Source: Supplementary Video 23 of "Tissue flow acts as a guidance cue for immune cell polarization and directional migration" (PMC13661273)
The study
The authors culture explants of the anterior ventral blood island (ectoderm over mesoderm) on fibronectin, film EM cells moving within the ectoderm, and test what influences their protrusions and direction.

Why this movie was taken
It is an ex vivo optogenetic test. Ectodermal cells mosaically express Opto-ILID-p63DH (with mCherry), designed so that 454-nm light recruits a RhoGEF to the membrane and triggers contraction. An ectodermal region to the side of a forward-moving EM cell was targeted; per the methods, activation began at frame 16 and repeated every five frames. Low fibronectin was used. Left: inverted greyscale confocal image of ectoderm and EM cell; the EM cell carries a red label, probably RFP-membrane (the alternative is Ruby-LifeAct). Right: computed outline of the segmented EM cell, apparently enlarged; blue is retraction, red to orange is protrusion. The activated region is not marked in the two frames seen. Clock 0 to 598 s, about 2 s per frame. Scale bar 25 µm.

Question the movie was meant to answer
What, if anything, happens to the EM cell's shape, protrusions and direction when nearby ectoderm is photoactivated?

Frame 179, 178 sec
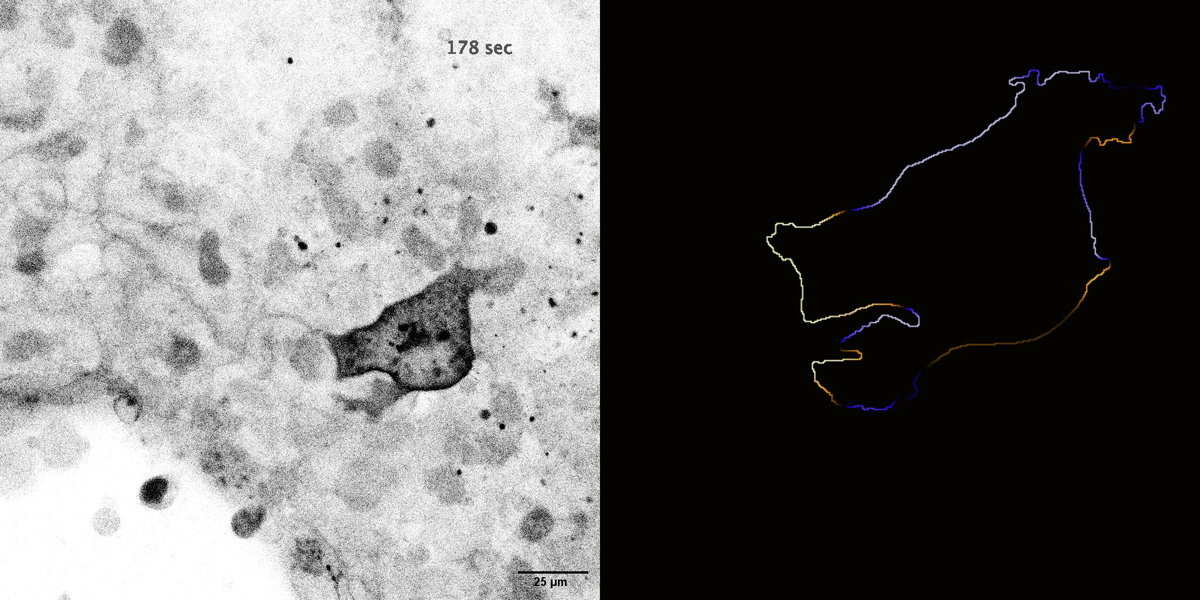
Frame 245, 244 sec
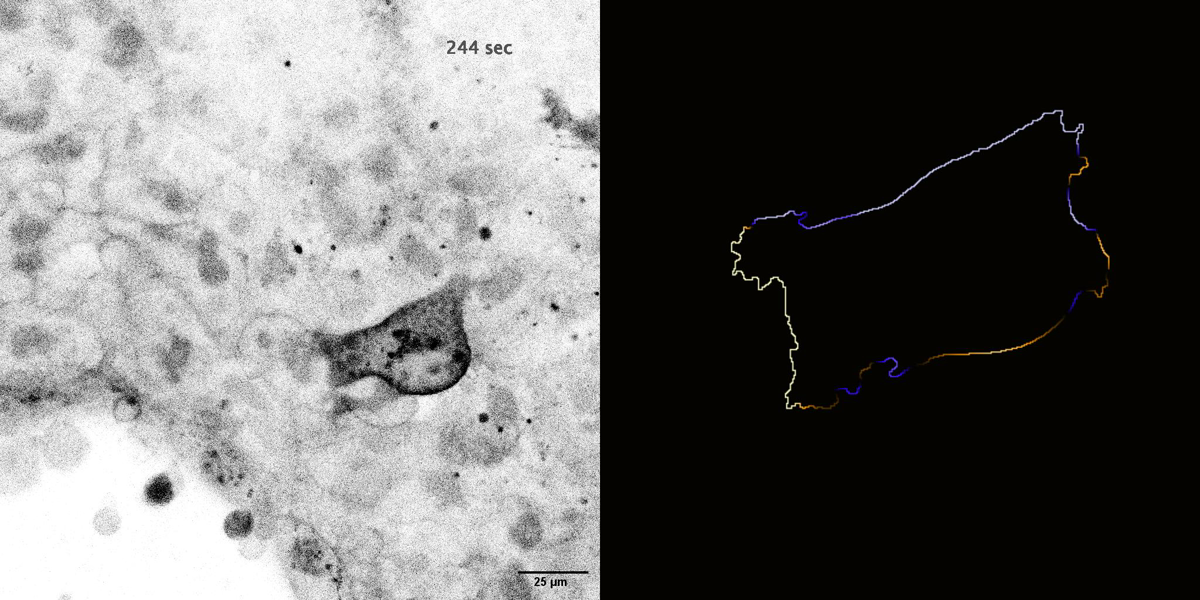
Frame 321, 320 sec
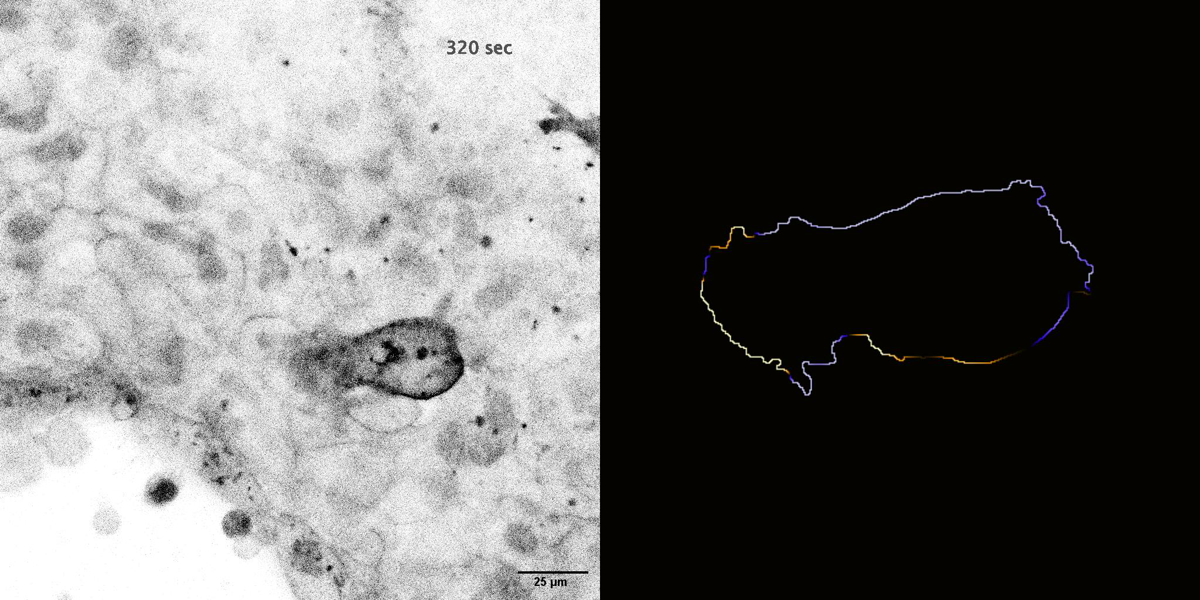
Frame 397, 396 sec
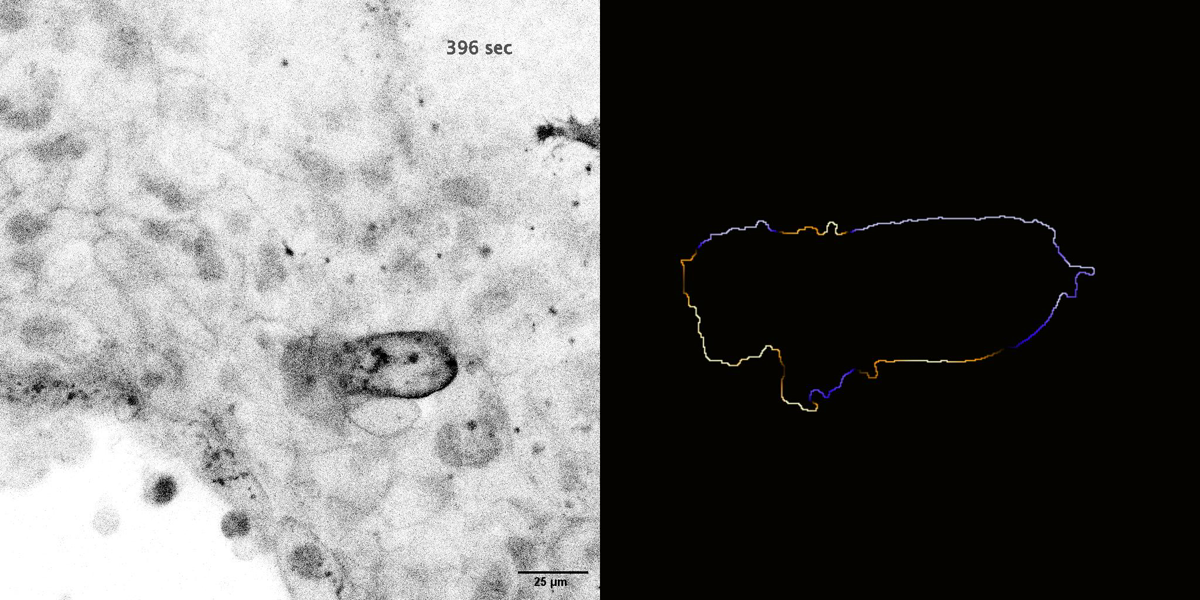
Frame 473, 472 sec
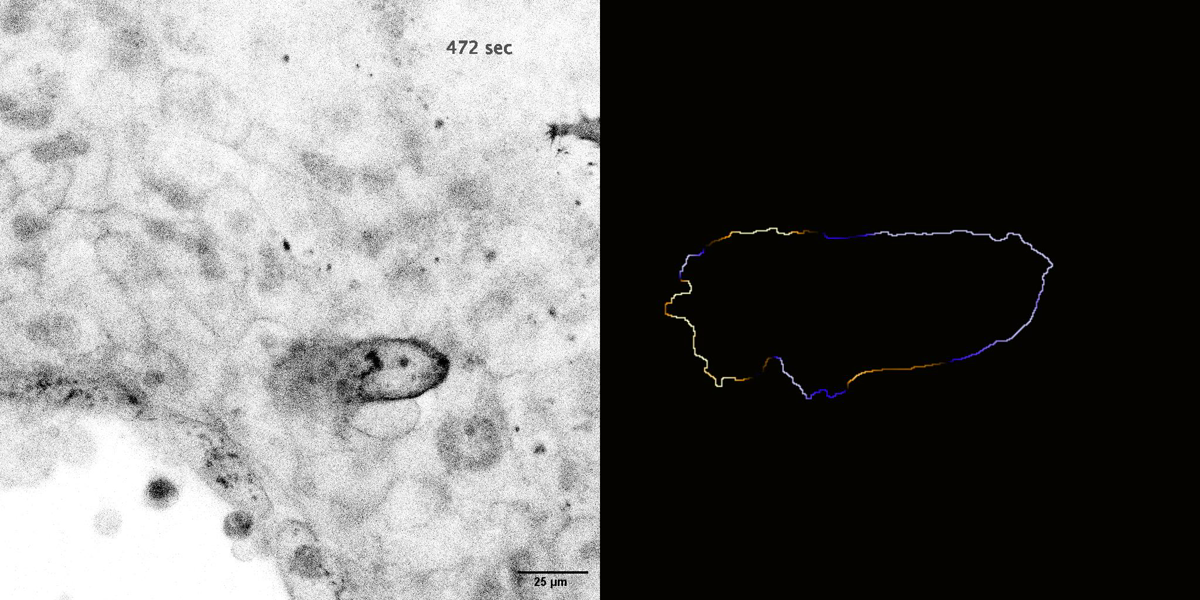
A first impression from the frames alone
Scattered granules gather into one cluster between a newly visible clear zone and the new front. At 0 s dark granules are spread through the cell body and no clear zone stands out. From about 137-154 s a pale oval appears near the rear, and the granules draw together ahead of it. By the end, one irregular cluster sits at the boundary between the clear zone and the fan. If the clear zone is the nucleus and the cluster is endosomal or Golgi membrane, the cell has reorganised its internal axis with the organelles ahead of the nucleus, beyond a change in surface protrusion. The timing, near the granule reversal, makes this a candidate internal marker of the commitment to turn. A focal shift bringing the nucleus into plane is the main alternative.

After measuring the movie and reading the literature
Granule cluster was there before the turn
In one turning frog embryonic immune cell, the dark granules that seem to gather ahead of a newly visible pale zone were already grouped beside it at the start and tightened only modestly; the image section changed during the turn, so a true internal rearrangement is untested.

What is missing comes first. The claim needs a z-stack with nuclear and organelle markers and an independent turning cell. Neither is available: this is one cell with one label, and no z-stack is described for the ex vivo optogenetics. The one fair comparison, Video 24, probably follows the same cell.

The first reader proposed that as this embryonic myeloid cell turns toward contracting ectoderm, scattered granules gather ahead of a nucleus that appears at 137-154 s, marking commitment to turn. The final layout is real: a dark cluster lies between a pale oval and the new fan. The history is different. The cluster is already grouped beside the pale region at frame 4, and the pale region is measurable at frame 5 and brightens without an onset.

The cluster does tighten: its radius falls 6% by frames 120-245 and 24% by the end, and its pieces merge in projection. Yet dark spots overall do not draw together relative to the cell, and visible cell area shrinks by more than a third. The fan blurs, the tether vanishes and granules over the pale zone fade, while fine detail in surrounding tissue roughly halves above the cell after frame 149. I read this mainly as a changing section through a rounding cell. Against that, surrounding detail first rises to 101-149, so early brightening of the pale zone is not explained by the measured loss of detail.

The line from pale zone to cluster turns about 61 degrees. It is halfway at frame 297, after the new left edge (221) and near the collapse of the old front (281). On this measure the internal layout follows the edge. One measure disagrees: direction to the neighbouring round granule is halfway at 77, because that granule moved early. After 133 the granule pair holds its direction and the pale zone shifts relative to both. Nuclear sliding and a different slice would both look like this; I keep sliding at 27%.

Repeat: 0 of 2 movies, and only one comparable. In Video 24 a protrusion appears at lower right while granules lie lower-left.

Source figures could not be opened; its text reports protrusion direction and says native cells keep the nucleus nearer the back. Dendritic cells with the nucleus behind their organelles are known with markers. The commitment-marker reading is not supported.

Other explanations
1. Real sliding of the nucleus relative to a coherent granule group during old-front collapse. For: 61 deg turn of the zone-to-cluster line, fixed granule pair, halfway 297 close to collapse at 281. Against: section changes over the same period; no marker; not seen in Video 24. About 27%.
2. Active gathering of endosomes/Golgi/lysosomes as an early marker of commitment. For: radius down 24%, largest-piece share up to 1.00; cell-to-round-granule direction halfway early, at 77, though that reflects one granule's movement before 133. Against: grouped at frame 4, spots overall not gathering, main tightening and the cluster turn after the left edge's halfway point at 221. About 8%.
3. Pale zone is a vacuole or thin region rather than nucleus. No marker; rear position and size fit a nucleus. About 3%.
4. Bleaching or display scaling. Cluster stays at 29-64 grey levels and tissue means change little; may contribute to contrast. About 2%.

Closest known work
Nearest opened: PMC12307229 (passages): dendritic cells in dense collagen put the nucleus behind centrosome and organelles (60% MTOC-first, against 20% in low-density gel). Same order of parts; differs in having markers, many cells, and no turn induced by tissue flow. Source PMC13661273 (opened): native EM cells have the nucleus nearer the back. What would be left as new is only the order of events inside an EM cell during a flow-induced turn, and one unmarked cell does not establish it. Abstract openings only: PMC9179490 (Dictyostelium centrosome usually behind nucleus, opposite order); PMC7593626 and PMC12058119 (Golgi/centrosome reorientation in migration); PMC10354229 (perinuclear endolysosome clustering in phagocytes).

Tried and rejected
Duplicate or spliced frames: none. Cluster radius uses a 22-px window, so spread of all spots was measured too; they disagree in direction and both are reported. The first draft called the radius flat to 245; window means show a small fall. Zone centre by blurred maximum checked against segmentation: end angles 153 against 173 deg, halfway 273 against 297. Segmentation at frame 5 is irregular. Low-granule track invalid after about 461. Rigid rotation of all contents rejected after 133 only. Whole-field drift under about 16 px does not prove z motion. Patch matching needed flipped controls, and two of four patches failed them.

